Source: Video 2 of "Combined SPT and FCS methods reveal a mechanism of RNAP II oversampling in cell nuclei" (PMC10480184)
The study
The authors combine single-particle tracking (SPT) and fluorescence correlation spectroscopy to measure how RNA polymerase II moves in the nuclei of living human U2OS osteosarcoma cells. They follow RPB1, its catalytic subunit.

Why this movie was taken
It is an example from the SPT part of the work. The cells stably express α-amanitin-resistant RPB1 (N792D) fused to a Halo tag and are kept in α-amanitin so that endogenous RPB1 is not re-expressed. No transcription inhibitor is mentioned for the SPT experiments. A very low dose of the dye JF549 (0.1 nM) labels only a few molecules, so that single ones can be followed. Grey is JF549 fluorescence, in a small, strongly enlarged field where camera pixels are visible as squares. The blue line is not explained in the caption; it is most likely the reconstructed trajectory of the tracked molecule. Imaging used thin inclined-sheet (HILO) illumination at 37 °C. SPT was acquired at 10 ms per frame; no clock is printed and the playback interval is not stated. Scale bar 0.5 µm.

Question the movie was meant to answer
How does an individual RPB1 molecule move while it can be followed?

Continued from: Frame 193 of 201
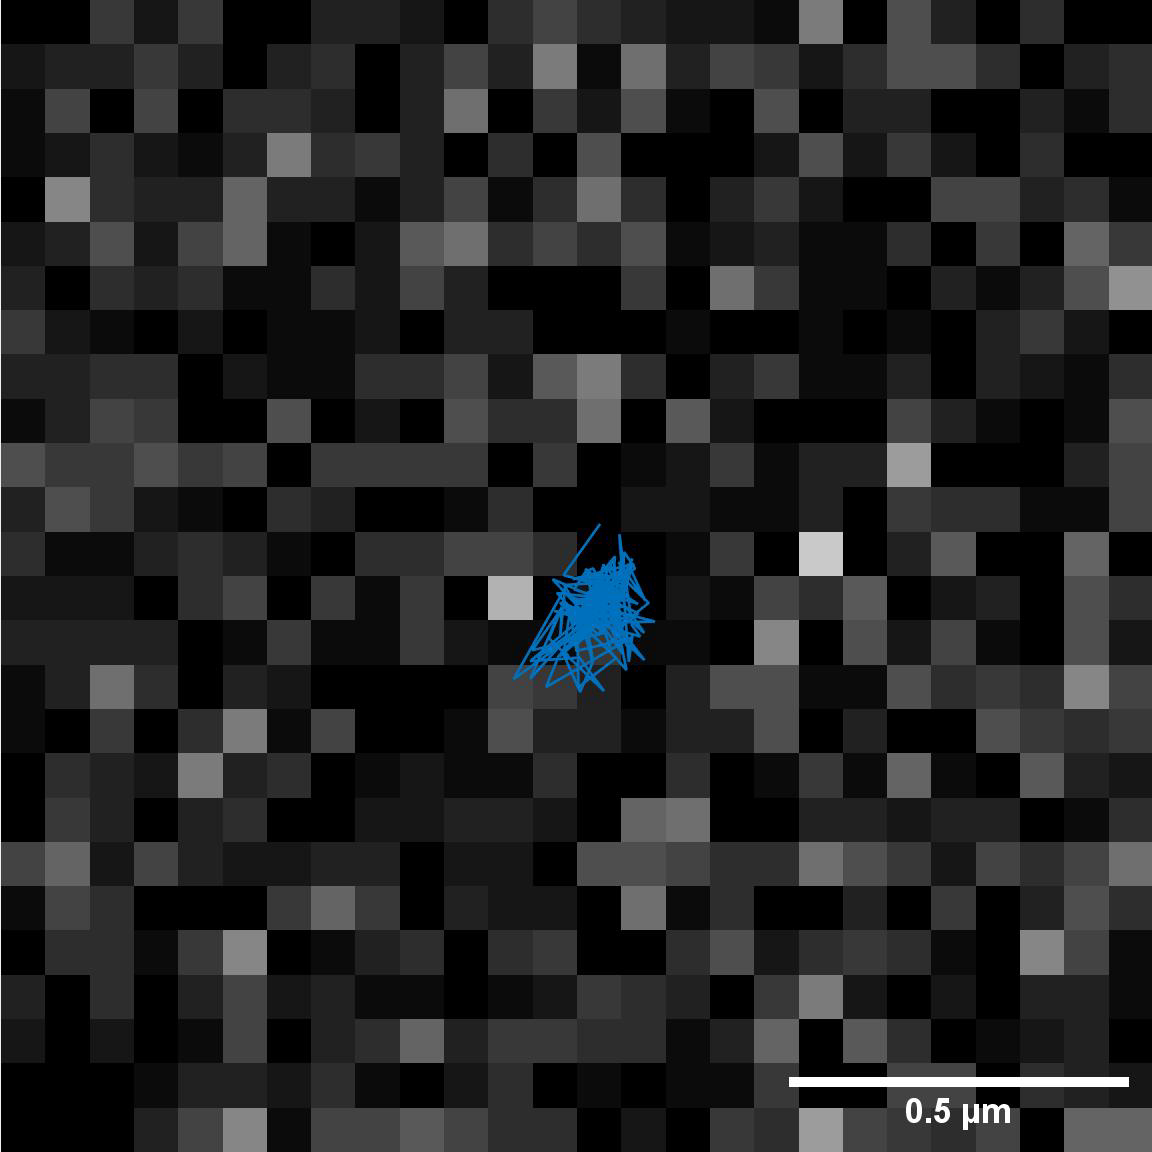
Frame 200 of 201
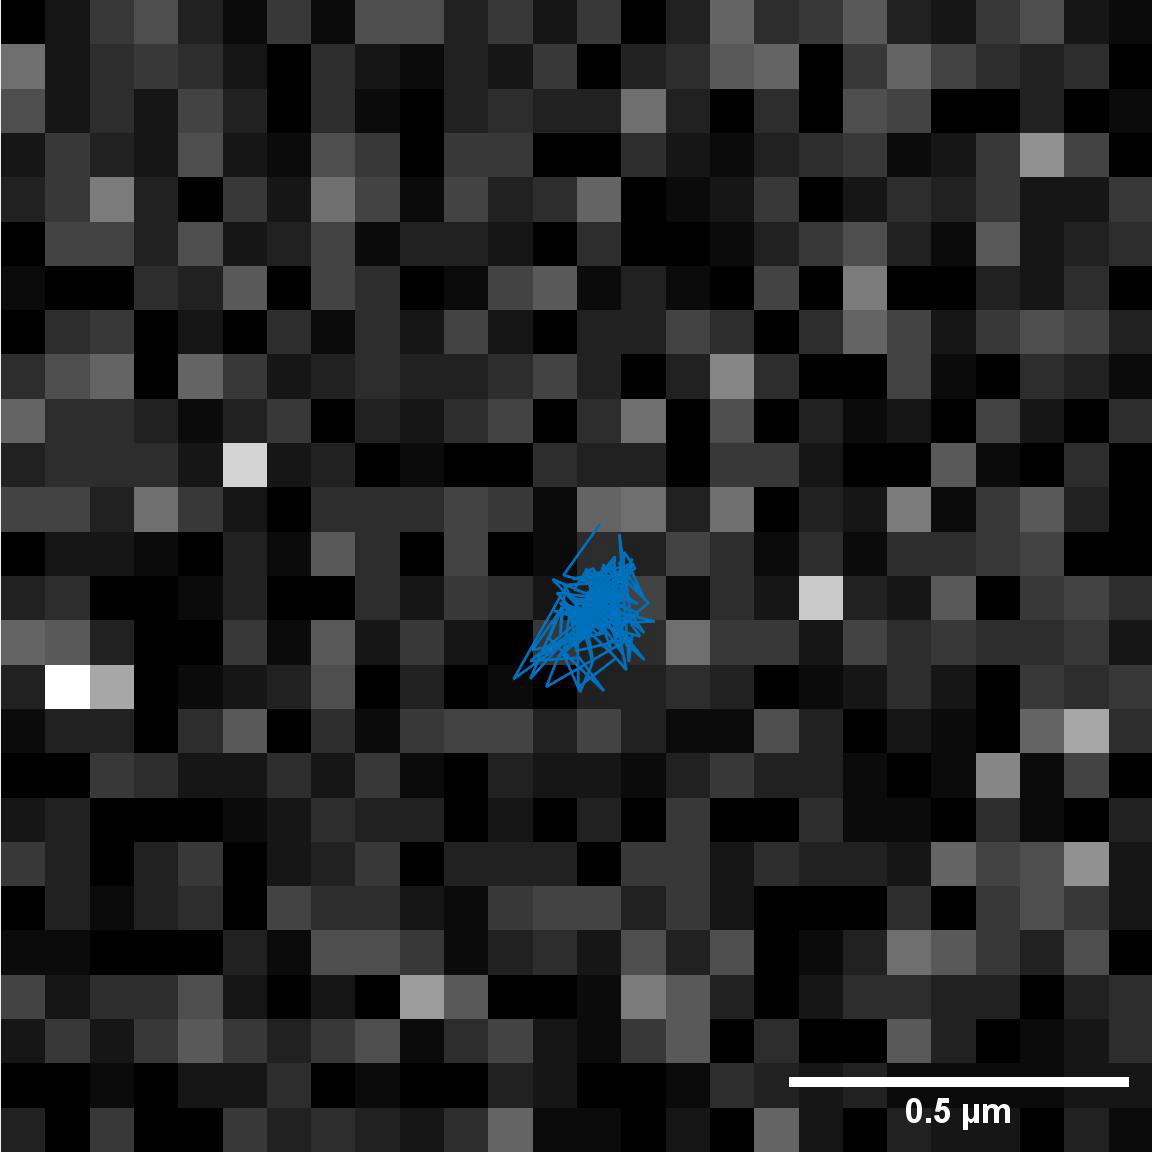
The polymerase stays out of sight, which fits permanent bleaching of its single JF549 dye. Release is not excluded, but it would have had to carry the enzyme out of the thin illuminated layer within about one 10 ms frame and without a blurred trace. No RPB1 signal returns over 70 ms more (at 10 ms per frame), and the track gains no segment. The isolated bright points that remain lack the roughly 0.3 µm spread of a real molecule, so they are probably noise. This weakens the case for a very brief blink, but JF549 dark states can last longer.

The movie therefore ends with one RPB1 that stayed confined to about 265 nm, localisation error included, for some 1.9 s. Chromatin binding is the best explanation, but this is a lower limit on its residence, and one trajectory cannot tell promoter binding, pausing and elongation apart, or show how common such binding is.

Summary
RNA polymerase II alternates between diffusing through the nucleoplasm and engaging DNA; once bound, it moves with the chromatin fibre. Here one Halo-RPB1 probably stays chromatin-bound for as long as it is visible, about 1.9 s (times assume 10 ms per frame). The molecule is already in place at frame 1, so its arrival is not seen. By 0.16 s its steps fold back within about 110 nm, whereas a free polymerase would typically have travelled about a micrometre. Leaving out the outlying first point, its range is about 130 nm at 0.5 s, 175 nm at 0.7 s and 250 nm at 1 s; after about 1.3 s it stays near 265 nm. Beneath the jitter, the averaged RPB1 position moves to one side from about 0.6 s, lies roughly 95 nm from its early place at 1.0–1.2 s, and is back within some 25 nm after 1.5 s. A bound locus wandering within a limited territory, blurred by localisation error, best explains this. The RPB1 signal vanishes in one step between frames 192 and 193, without prior dimming or an outward step, and does not return by frame 200. That is how a single dye bleaches; release is much less likely but not excluded.

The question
This RPB1 molecule moves by small, repeatedly reversing steps around a slowly wandering position, without free diffusion or sustained directed travel. The movie answers the question clearly for this molecule's overall motion: frames 8–24 show early reversals, frames 61–124 the shift to one side, and frames 128–192 the return without further expansion. By contrast, a tracked molecule in a companion movie of the study takes steps of about 0.2 µm per frame and spreads over more than 1.5 µm within 30 frames. The movie answers only partly what holds the polymerase. Chromatin binding is inferred, because DNA is not labelled; promoter binding, pausing and elongation would look alike, and retention in a transient polymerase cluster, which in mouse fibroblasts lasts about 8 s (PMC5080603), is not excluded. Frame-to-frame steps cancel one another as localisation error alone would make them, so true jostling at 10 ms cannot be measured here. One trajectory cannot show what fraction of polymerases is bound, and 1.9 s is only a minimum residence.

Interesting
First, the polymerase's range widens over about a second and then nearly stops growing. This could reveal the mobility and confinement of its chromatin locus: single nucleosomes in human cells are confined to a radius of about 140 nm (PMC6504897), a similar scale. Confidence is moderate, since one molecule made only one large excursion. Tracking a nearby labelled locus or H2B simultaneously, with fixed-cell controls for error, would test whether the two move together.

Second, RPB1 shifts to one flank by about 0.6–1.2 s and then returns. The shift itself is well supported, because the averaged light moves several times further than error alone allows. Its cause is open: the locus may have wandered, the polymerase may have been held by different partners, or the whole nucleus or stage may have moved, since the field has no second landmark. Other bound molecules in the same nucleus would expose shared drift, and labelled Mediator could reveal partner contacts.

Third, binding outlasts the visible signal or ends with it; the movie cannot say which. Confidence is fairly high that bleaching ended the track, because the loss took one frame. Varying laser power and using intermittent exposures would separate bleaching from release, and blocking initiation or pause release would show which engaged state lasts.

